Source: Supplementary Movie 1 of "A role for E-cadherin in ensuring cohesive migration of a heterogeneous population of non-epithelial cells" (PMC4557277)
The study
The authors film the posterior midgut of living Drosophila embryos as it migrates. It contains principal midgut epithelial cells (PMECs), interstitial cell precursors (ICPs) and adult midgut precursors (AMPs). They ask how these different cell types move together, and test the adhesion protein E-cadherin and its regulators.

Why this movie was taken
It is part of the basic description of the ICPs, with no E-cadherin manipulation. The embryo expresses UAS-SrcGFP, a membrane-bound GFP, under insc-Gal4. Within the midgut this driver is specific for ICPs and AMPs, so PMECs are not labelled; it is also active in some other tissues, such as the nervous system. Single greyscale panel, brighter meaning more GFP. Live two-photon imaging; each frame is a maximum projection of 2 z-slices of 1.5 µm. Frames are 2 min apart, 33 frames, starting mid germband retraction. No clock or scale bar is printed.

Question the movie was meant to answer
What do the shapes of individual ICPs and their contacts with other cells look like over time during midgut migration?

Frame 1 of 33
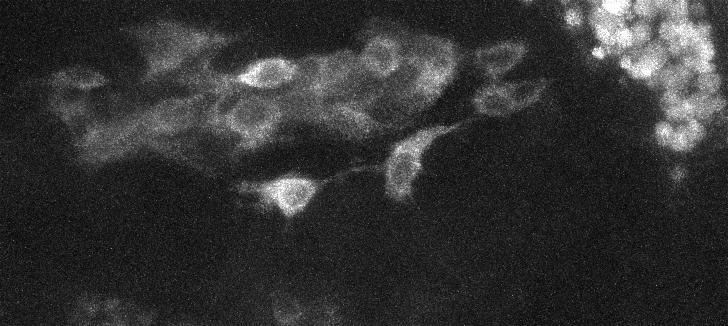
The posterior midgut is migrating as a mixed cohort. In *Drosophila*, endodermal cells lose their epithelial organisation and later rebuild the gut epithelium. Other work shows that PMECs use the visceral mesoderm as their substrate, while mesenchymal ICPs and AMPs sit attached to the PMECs' inner, apical side and are thought to be carried along (PMC9281564); AMPs are set aside for the adult gut. E-cadherin can hold such cells together while its turnover lets them change neighbours. Here nothing is perturbed: membrane-bound SrcGFP under insc-Gal4 outlines ICPs and AMPs, to show what shapes ICPs take and whom they touch. PMECs are unlabelled, so dark gaps may be full of cells.

At mid germband retraction, the labelled cells are already mesenchyme-like and elongated. Many lie in a loose, overlapping group, while two stand apart, their membranes clear around darker, probably nuclear, centres. One of these extends a hair-thin process to, or very near, the other, which itself tapers into a long protrusion toward a pair of cells beyond. ICPs may therefore keep contact over more than a cell length, though a still cannot tell active probing from a tether left by separating cells, or show adhesion at the tips. Spindle-shaped, the isolated cells are probably ICPs, though AMPs carry the same label. The bright globules farther off are solid, varied in size and smaller than ICPs, so they are probably autofluorescent yolk rather than labelled cells.

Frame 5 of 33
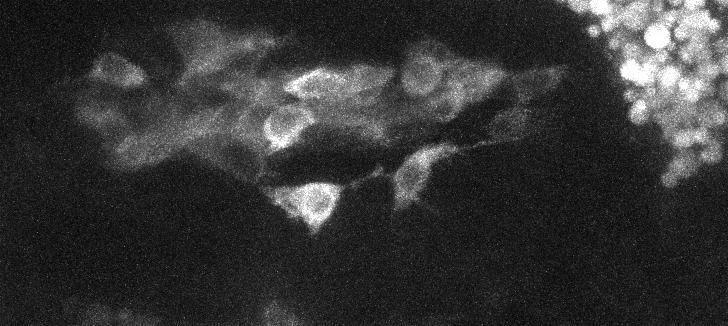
The ICPs travel as a group yet keep reshaping their contacts. Over 8 minutes the labelled cells shift the same way, toward the yolk, which itself moves on; retracting tissue may carry them partly, but they do not move as a rigid sheet, since the cohort's brightest ICP goes nearly twice as far as the rear isolated cell. The rear of the two isolated cells gains on the front one, so their gap narrows. Even so, the hair-thin process between them is remodelled: it stays continuous at first, then grows a small side branch, and now seems to end in a thickened tip just short of the front cell, though a link could lie outside the thin imaged slab. A tether being stretched would not do this as the cells approach, so actin-driven probing is more likely. The front cell's forward protrusion has thinned into a filament still reaching toward the pair ahead, while short spikes appear at its rear. Of that pair, the cell the filament reaches advances least and loses about a third of its signal, so it is probably tilting out of the slab and the filament's far contact is becoming hard to follow.

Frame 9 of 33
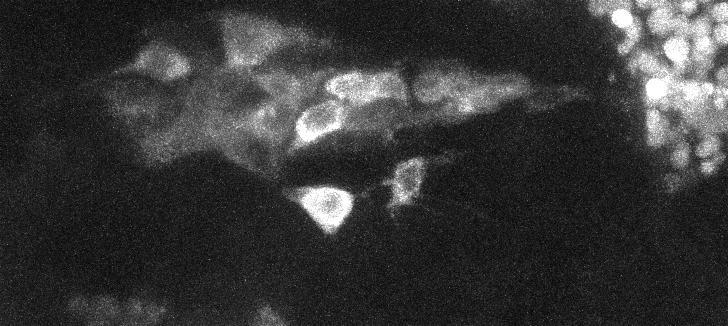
The two isolated ICPs are falling behind the cohort while keeping hold of each other. Over 8 minutes the two bright ICPs of the main group move more than twice as far as the rear isolated cell, and the front isolated cell does not advance at all, so the embryo's tissues are not carrying all the cells equally. The yolk also shifts, so not all of the group's displacement is crawling.

The process between the pair shortens as its thickened node approaches the front cell and merges with a nub on its flank. It was continuous again 2 minutes after the apparent gap, so that gap was probably a brief or out-of-slab interruption; now the link is faint. The rear cell draws in its broad tail. The front cell becomes compact and spiky as its forward filament shrinks to a stub, yet a new hair-thin process grows from its opposite flank over about 6 minutes to more than a cell length. Loss of the old forward hold could explain its stalling, but the cell is evidently still probing, and the filament and the faded cell ahead may simply have left the slab. Within the group, the two bright ICPs advance side by side, their borders now almost touching although their centres are no closer, and the upper one closes on the more slowly moving cells in front, leaving a narrow dark gap.

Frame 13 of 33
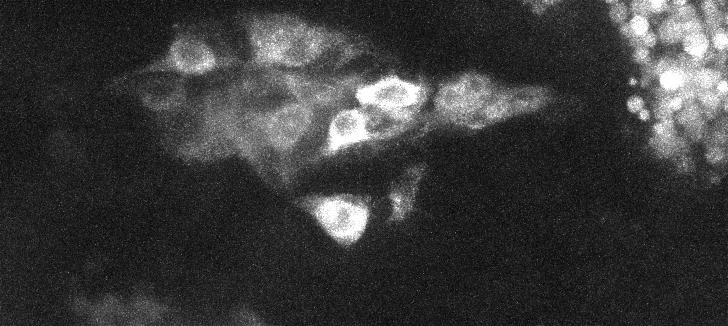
The ICP cohort keeps advancing while its members tighten their neighbour contacts, and the isolated pair loses its visible link. Over 8 minutes the two bright ICPs in the group move roughly twice as far as the rear isolated cell, whose small advance is close to the yolk's own shift and could be passive.

The process between the pair shortens to a stub on the rear cell, then is no longer visible. Retraction is plausible, but the front cell fades too and is probably sinking out of the slab, so I cannot say the contact broke.

In the group, the lower bright ICP rounds up over a tapered rear tail, and the upper one briefly shows small spikes. A dimmer labelled cell now resolves between them, bordering both, so whether they touch directly is uncertain. The faint tapered outline at the very front is not a protrusion but the last visible membrane of the cell that had been leading; it slows and fades away, probably leaving the slab, and the cells behind it, still edging forward, become the visible front.

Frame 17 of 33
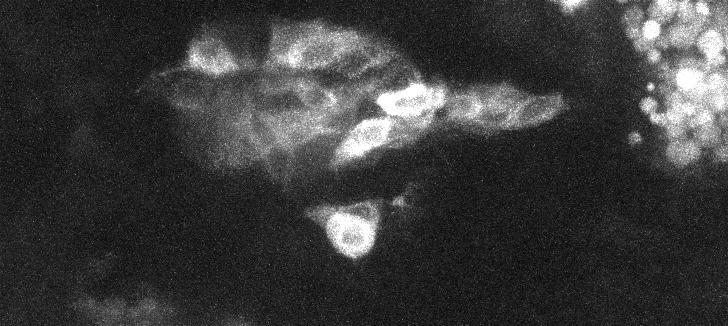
The cohort is compacting as its ICPs reshape against one another. Over 8 minutes the lower bright ICP changes progressively from a rounded body with a tail into a broad wedge, its blunt front still against the dimmer cell and its narrow end trailing. Such stretching fits a cell pulling forward on its neighbours, though being drawn along by them would look the same. The upper bright ICP nearly closes the dark gap to the leading cells, which advance a little less. The bright ICPs and the cohort's rearmost cell all move about one and a half times as far as the yolk, so tissue shift explains much of the advance but probably not all of it; the closing gap is the clearest evidence of movement between cells.

The rear isolated ICP rounds up and drops away from the group. A dimmer, membrane-outlined profile with a dark centre emerges beside it, so it probably has a labelled companion, and the broad tail I assigned to it may partly belong to that cell. The front cell's body fades while a bright spot and wisp persist, supporting its exit from the slab over a proven break.

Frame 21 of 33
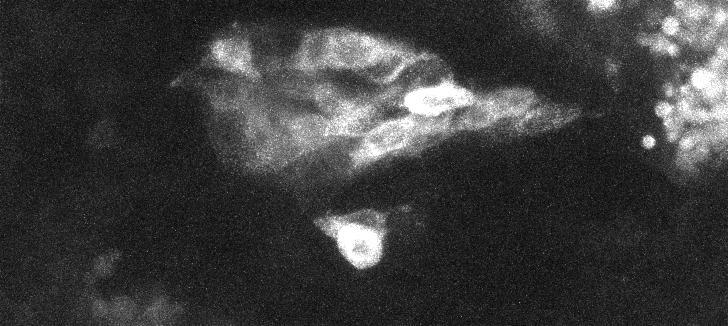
The ICPs at the front are probing ahead while those behind pack in against them. A hair-thin process appears at the leading tip 4 minutes into the interval, lengthens within 2 minutes, then is shorter and fainter. Growth this fast fits an actin-based filopodium, although its tip could be leaving the slab. The upper bright ICP advances about twice as far as the yolk and more than the leading tip, and its front now abuts the leading cells, so real movement within the cohort is clearer than before. The lower bright ICP slims into a spindle but dims, probably sinking partly out of focus.

Deeper in the group, a membrane sharpens and bends around a dark profile, possibly an ICP sheet moulded against an unlabelled cell. The rearmost cell's trailing process shortens and straightens, as in retraction under tension. The isolated ICP and its companion still lag together; beside them, the front cell's remnant becomes a small round spot and fades, which shows neither adhesion nor rupture.

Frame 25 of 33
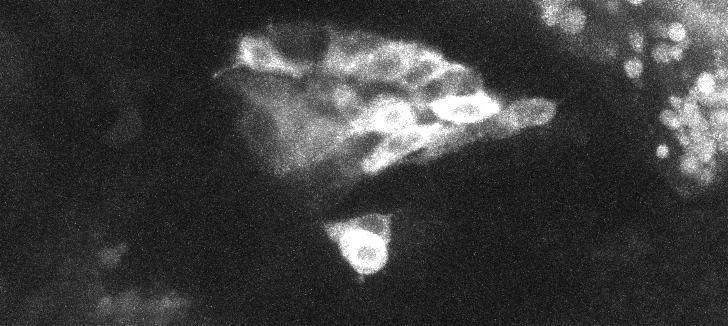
The cohort's rear keeps pace with its leading bright ICP while the cells between them keep packing together. The rearmost cell and the upper bright ICP each move at least one and a half times as far as most of the yolk; the lower bright ICP trails slightly and the isolated pair hardly moves, so cells are still sliding past one another. The rear cell's trailing process shortens, and a slender arm reaches forward beneath a dark, probably unlabelled cell. Its body may be drawn along by that forward hold as the tail detaches, though adhesion and force are not visible.

At the front, the tapered leading cell dims steadily while still edging forward, and its hair-thin process flickers back once before fading, leaving a rounded cell at the visible edge; loss from the slab is likelier than retraction. Between the two bright ICPs, a rounded cell sharpens progressively, probably rising into focus, and borders the lower one. The bent membrane now separates several closely packed profiles: some may be dim labelled cells, so moulding around a single unlabelled cell looks too simple.

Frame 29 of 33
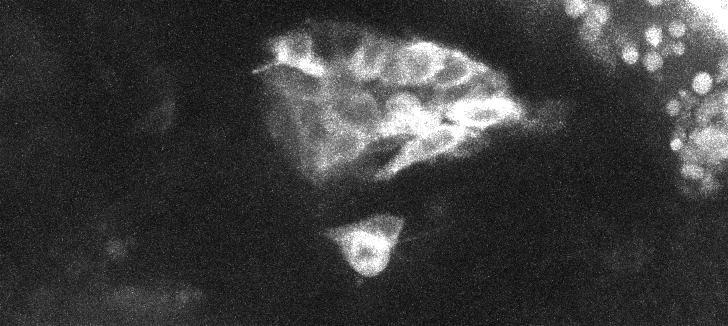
The cohort is shortening from behind: its rearmost cell advances about twice as far as much of the nearby yolk and outpaces the cells ahead, so the distance to the upper bright ICP falls by about a tenth. Its forward arm becomes shorter and thicker as the dark gap beneath which it reached narrows, while its thin trailing process persists. This fits the body contracting toward a forward hold, although being pushed or towed remains possible.

Further forward, the rounded ICP between the two bright ones stretches, then presses against the upper one as the small dark gap between them nearly closes. The lower ICP's tail tapers alongside a persistent dark cleft, so contacts are not tightening everywhere. The rear haze resolves into dim rounded outlines, probably labelled cells rising into focus. The leading cell moves on almost as far as the upper bright ICP while losing about two thirds of its signal, so it is probably leaving the slab rather than halting.

The isolated pair barely moves, yet faint hair-thin processes now run forward from it. They could be new probes or old tethers re-entering focus; either way, falling behind has not left these cells without long processes.

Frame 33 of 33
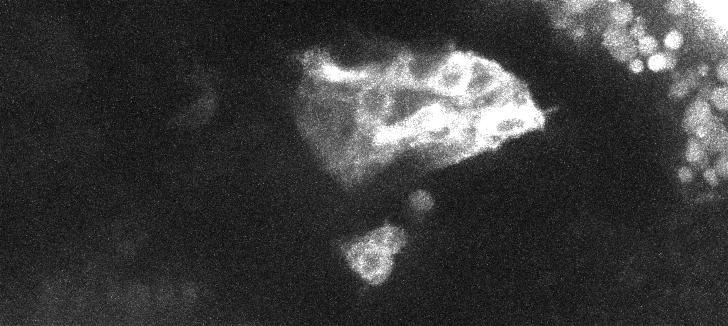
The cohort's front renews its probing as its rear pulls in the last of its tail. The rearmost cell's trailing process disappears, consistent with tail retraction, but its body gains only slightly on the upper bright ICP, now the visible leader, whose own advance is about that of the fastest nearby yolk. A hair-thin process shoots from the leader's tip within 2 minutes and is a stub 2 minutes later, behaviour typical of an actin-based filopodium, though its tip may have left the slab.

Behind it, the rounded ICP becomes a long spindle with a blunt rear, perhaps by stretching between neighbours or because another part rises into focus. Deeper in the group a labelled rim first encloses a dark area as wide as a whole ICP, then within 2 minutes gives way to a small ringed cell beside a dark space above the spindle. ICPs may briefly surround one or more unlabelled cells here, but a change of focal level through several cells would look alike. The cleft beside the lower ICP fills while that cell's tail fades, so packing is still being rearranged.

The isolated pair lags and its fine processes vanish. The solid sphere brightening nearby could be yolk or a cell remnant, so it gives no evidence of a restored link.

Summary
ICPs, labelled with membrane GFP under insc-Gal4, migrate here as a loose mesenchymal cohort that packs together as it goes. In other work, unlabelled PMECs move on the visceral mesoderm with ICPs attached to their inner side and carried along (PMC9281564); this movie cannot show that division of labour. At 0 min the cells are strung out, and two isolated, probable ICPs are linked, or nearly so, by a hair-thin process. By 16 min that process has shortened, and by 24 min it is gone, as the front cell probably sinks out of the slab. From 24 to 40 min the bright ICPs stretch, round up and move up against the leading cells. From 40 to 64 min the rearmost cell loses its trailing process, and between 48 and 56 min it gains on the cells ahead. The cohort's visible length roughly halves, but the rearmost cell and the upper bright ICP travel the same total distance and stay nearly equally spaced. The length is lost ahead of that ICP, as it closes on slower leaders and as leaders fade from view one after another. Brief filopodium-like processes extend from the tip near 38 and 62 min. Tissue shift contributes to the motion, but changing distances between cells show real rearrangement.

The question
Partly answered. Individual ICPs are mesenchyme-like and changeable: spindles, wedges, rounded bodies with tails and cells with long thin processes, with single cells switching between these within minutes (frames 1, 9, 17 and 25). Their apparent contacts range from a hair-thin process spanning more than a cell length (frames 1–9) to broad abutment between bodies (frames 17–33), and neighbours slide past one another. Shapes are therefore answered well, contacts less so. PMECs are unlabelled, so ICP–PMEC contacts can only be guessed from dark profiles, including one large dark area briefly ringed by labelled membrane (frames 30–31); ICPs and AMPs share the label; and the thin slab makes lost contact hard to separate from lost focus. Adhesion itself is not visible.

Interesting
First, the cohort shortens at its front, not its rear. At least four successive leading cells dim and vanish, the later ones while still moving forward, whereas spacing behind the upper bright ICP changes by only about a tenth. Leaders may be following a path that curves out of the slab, or slowing while followers catch up. I am fairly sure of the pattern, unsure of the cause. Full-depth imaging with labelled PMECs and visceral mesoderm would separate these.

Second, the process between the isolated cells carries a moving thickening and a side branch while the cells approach, and the front cell grows a second long process from 12 to 16 min after stalling. This suggests active probing, perhaps signalling, rather than a passive tether; moderate confidence. Actin and E-cadherin reporters, with mosaic labelling of each partner, would test it.

Third, the isolated bright cell and its companion lag and drift from the cohort, yet keep together, with fine forward processes between about 50 and 60 min. The bright cell covers only about a third of the cohort's distance. They may lack traction, hold another substrate or be AMPs. The lag is clear, identity uncertain. Lineage markers, longer tracking and ablating the companion would show whether they differ in fate or can rejoin.

